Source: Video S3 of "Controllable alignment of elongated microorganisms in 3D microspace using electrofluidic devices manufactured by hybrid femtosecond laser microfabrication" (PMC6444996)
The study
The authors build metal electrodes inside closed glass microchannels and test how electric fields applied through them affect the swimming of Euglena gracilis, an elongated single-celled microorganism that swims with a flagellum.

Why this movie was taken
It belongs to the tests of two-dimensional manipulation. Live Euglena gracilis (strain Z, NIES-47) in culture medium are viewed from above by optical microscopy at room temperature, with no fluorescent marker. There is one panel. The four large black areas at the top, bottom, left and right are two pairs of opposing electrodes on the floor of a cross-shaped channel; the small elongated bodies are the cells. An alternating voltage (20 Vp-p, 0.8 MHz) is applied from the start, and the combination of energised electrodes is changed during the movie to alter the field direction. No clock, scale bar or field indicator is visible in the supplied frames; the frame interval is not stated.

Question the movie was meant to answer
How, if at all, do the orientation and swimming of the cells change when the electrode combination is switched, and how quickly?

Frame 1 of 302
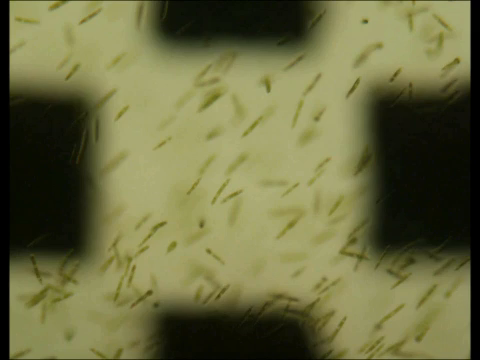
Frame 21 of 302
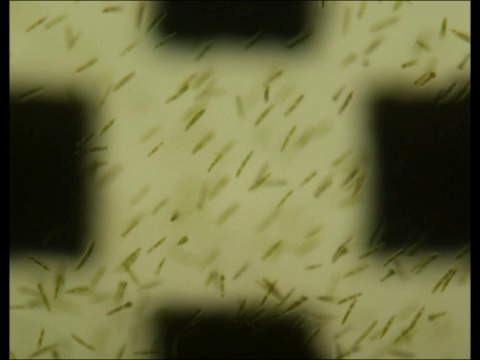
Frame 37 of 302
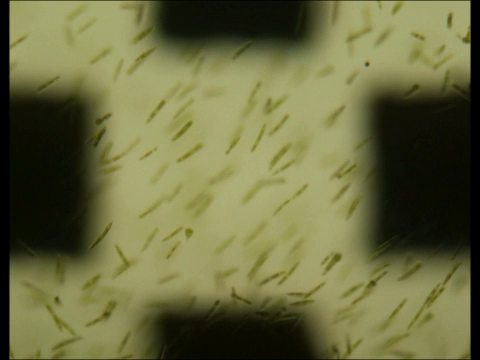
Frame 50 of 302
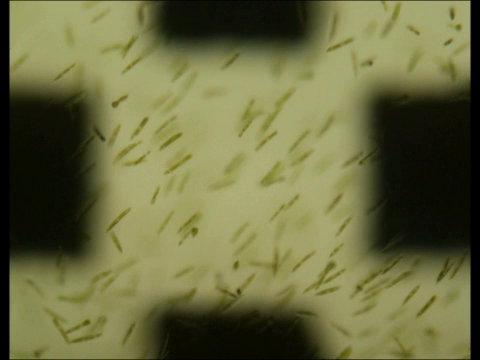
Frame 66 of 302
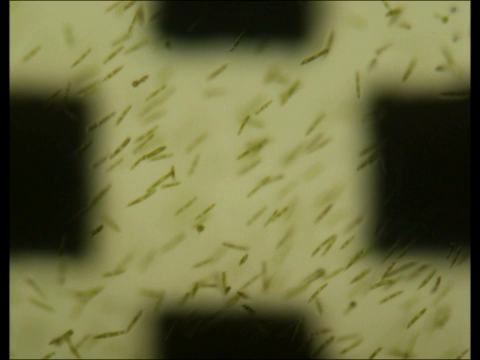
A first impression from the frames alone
Order and disorder swap corners when the diagonal swaps, revealing the probable electrode wiring. Seen: under the first diagonal (about frames 1-61), cells beyond the lower electrode's right corner are well ordered, while the lower-left corner holds crossed, tangled cells. Under the opposite diagonal (about 244-302) this is reversed: lower-left cells line up and the lower-right corner stays crossed and mixed. The upper-right corner also looks more ordered late than early. Crowding alone does not predict the swap. Established physics: if left and bottom share one potential and top and right the other, the corners between equal-potential neighbours have little field, while the other two corners have a strong field along the first diagonal. Swapping partners moves the weak-field corners. Inference: the cells map this wiring, and my notes' crowding explanation for the lower-right disorder was probably incomplete. The weak-field corners would serve as an internal near-field-off control.

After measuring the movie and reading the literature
Swimming cells reveal which electrodes share a voltage
In one movie with one switch between diagonals, the well-aligned and poorly aligned Euglena changed corners, as expected if two corners lie between electrodes at the same voltage and receive almost no field; that wiring is printed in the paper's own Figure 3.

First, the limits. This is one movie with one switching sequence. No repeat on the same device, no field-off movie of it and no switching log was available. I had seen the paper's Figure 3, which prints the wiring, before I modelled the field. And one test went against the fuller reading: my model's local field directions fit the cells worse than a single uniform diagonal.

An alternating field turns an elongated cell until its long axis lies along the field. The first reader noticed that order and disorder changed corners when the diagonal was switched, and guessed the wiring from it.

The swap is real. In frames 1-65 lower right and upper left are well ordered (0.85 and 0.80, where 1 is perfect), while lower left and upper right are looser (0.38 and 0.53). In frames 245-302 lower left and upper right are ordered (0.84 and 0.92), against lower right 0.14 and upper left 0.55. The predicted corners were better aligned in 65 of 65 and 57 of 57 frames, and in 7 of 7 blocks, though these share cells. A field-off movie of a two-electrode device shows no such order.

Crowding does not explain it: the darkness contributed by cells barely changes while order reverses.

Field strength does. With left and bottom at one voltage and top and right at the other, a simple model gives about 7e4 V/m in two corners and about 0.1e4 in the other two; exchanging partners moves the weak corners. Letting cell order depend on this strength improves the description from 0.725 to 0.825 in the first phase and from 0.480 to 0.776 in the last. The swapped wiring improves neither. Among eleven wirings the printed pair wins 6 of 6 blocks in frames 1-90 and 7 of 7 in frames 211-302; the middle setting is less certain, 5 of 8 for left against right. The dielectric torque itself is inferred, following the paper.

The weak corners are not a clean field-off control. Three of four weak-corner cases keep partial order, and in S2 alignment fades slowly after the field is removed. Whether cells remember or simply arrive aligned was not separated. Turning rate did not distinguish weak from strong corners, and speed did so only in the first phase.

Figure 3d,e labels the wiring, and its stills agree by eye. I found no comment on the corners in the passages read, and simulations only of the other devices. The nearest other paper I opened, PMC10673075, models the same drive scheme for a sphere. What remains new is a local measurement of an expected effect, and a warning that in such a chamber 'field on' leaves two corners nearly unexposed in the model.

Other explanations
1. Crowding (below 3%): integrated darkness barely changes (LL 0.058 to 0.053, LR 0.056 to 0.053) while order reverses.
2. Segmentation, shadow or focus artefact (below 2%): three measures agree and field-off S1 gives none.
3. Memory or cells arriving from strong-field zones (contributes, cannot create the swap): order in S2 falls slowly after the field goes off, 0.94 (frames 156-160) to 0.54 (221-225); UL in the last phase points at 7-16° in frames 231-280, near its earlier 25-30°. New -45° order in UR and LL cannot be memory. Memory versus arrival was not separated.
4. One uniform diagonal field everywhere: describes direction better than my model, but predicts equal corners, which 122 of 122 frames contradict; adding correct-wiring field strength improves it.
5. Other wirings: lower in every block of frames 1-90 and 211-302; not decided in the middle phase.
6. Light, flow or wall guidance (below 4%): not expected to swap with the electrodes, but no same-device field-off movie tests it.

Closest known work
PMC6444996 (opened; source): same movie, device and wiring; reports overall alignment and polarity labels. PMC10673075 (opened, selected passages; nearest other paper): models a four-electrode chamber with two adjacent electrodes against the other two; central field mainly homogeneous, and rotating the drive by 90° reorients trajectories. Same drive scheme; differs in pointed electrodes and a modelled sphere moved by dielectrophoresis, no swimming or elongated cells. PMC10879181 (title and opening only): four electrodes steering a liquid crystal; different material. What is left as new: the measured corner-by-corner order of swimming Euglena, its reversal on one switch, and residual order in weak corners. Searches found nothing closer, but much older electro-orientation work is outside this open set.

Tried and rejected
Local field-line direction: the modelled axes fit worse than a uniform diagonal, from a real difference or from the simplified 2D geometry; not separated.
Dose curve of order against field: not cleanly rising. Before masking, low bins go negative and the top bin dips (0.43, 0.50). After masking, the last phase is only 0.10 at 2.4-4.0e4 V/m and 0.76-0.77 above; the first phase is 0.68-0.74 above 2.4e4. No threshold claimed.
Unmasked wiring likelihoods were low (0.07 and 0.143) though still first; grid correlation of coherence with field strength only 0.30 and 0.45, and 0.01 or less in size in the middle phase.
Middle-phase wiring: left|right beats left|other three only narrowly overall (0.163 against 0.151), and loses 3 of 8 blocks. The middle-phase block contrast stays negative at first (-0.43, -0.51, -0.26, then 0.06, 0.03).
Turning rate: 3.4-5.7° per 6 frames in all corners under both diagonals, no separation. Displacement lower in weak corners in the first phase (4.7-4.8 against 6.6-6.8 px) but not clearly in the last (5.2, 6.4 against 6.3, 7.0). The linker favours straight, isolated cells, so this null is weak.
S4 and S5 not opened: z-direction device without these corners.

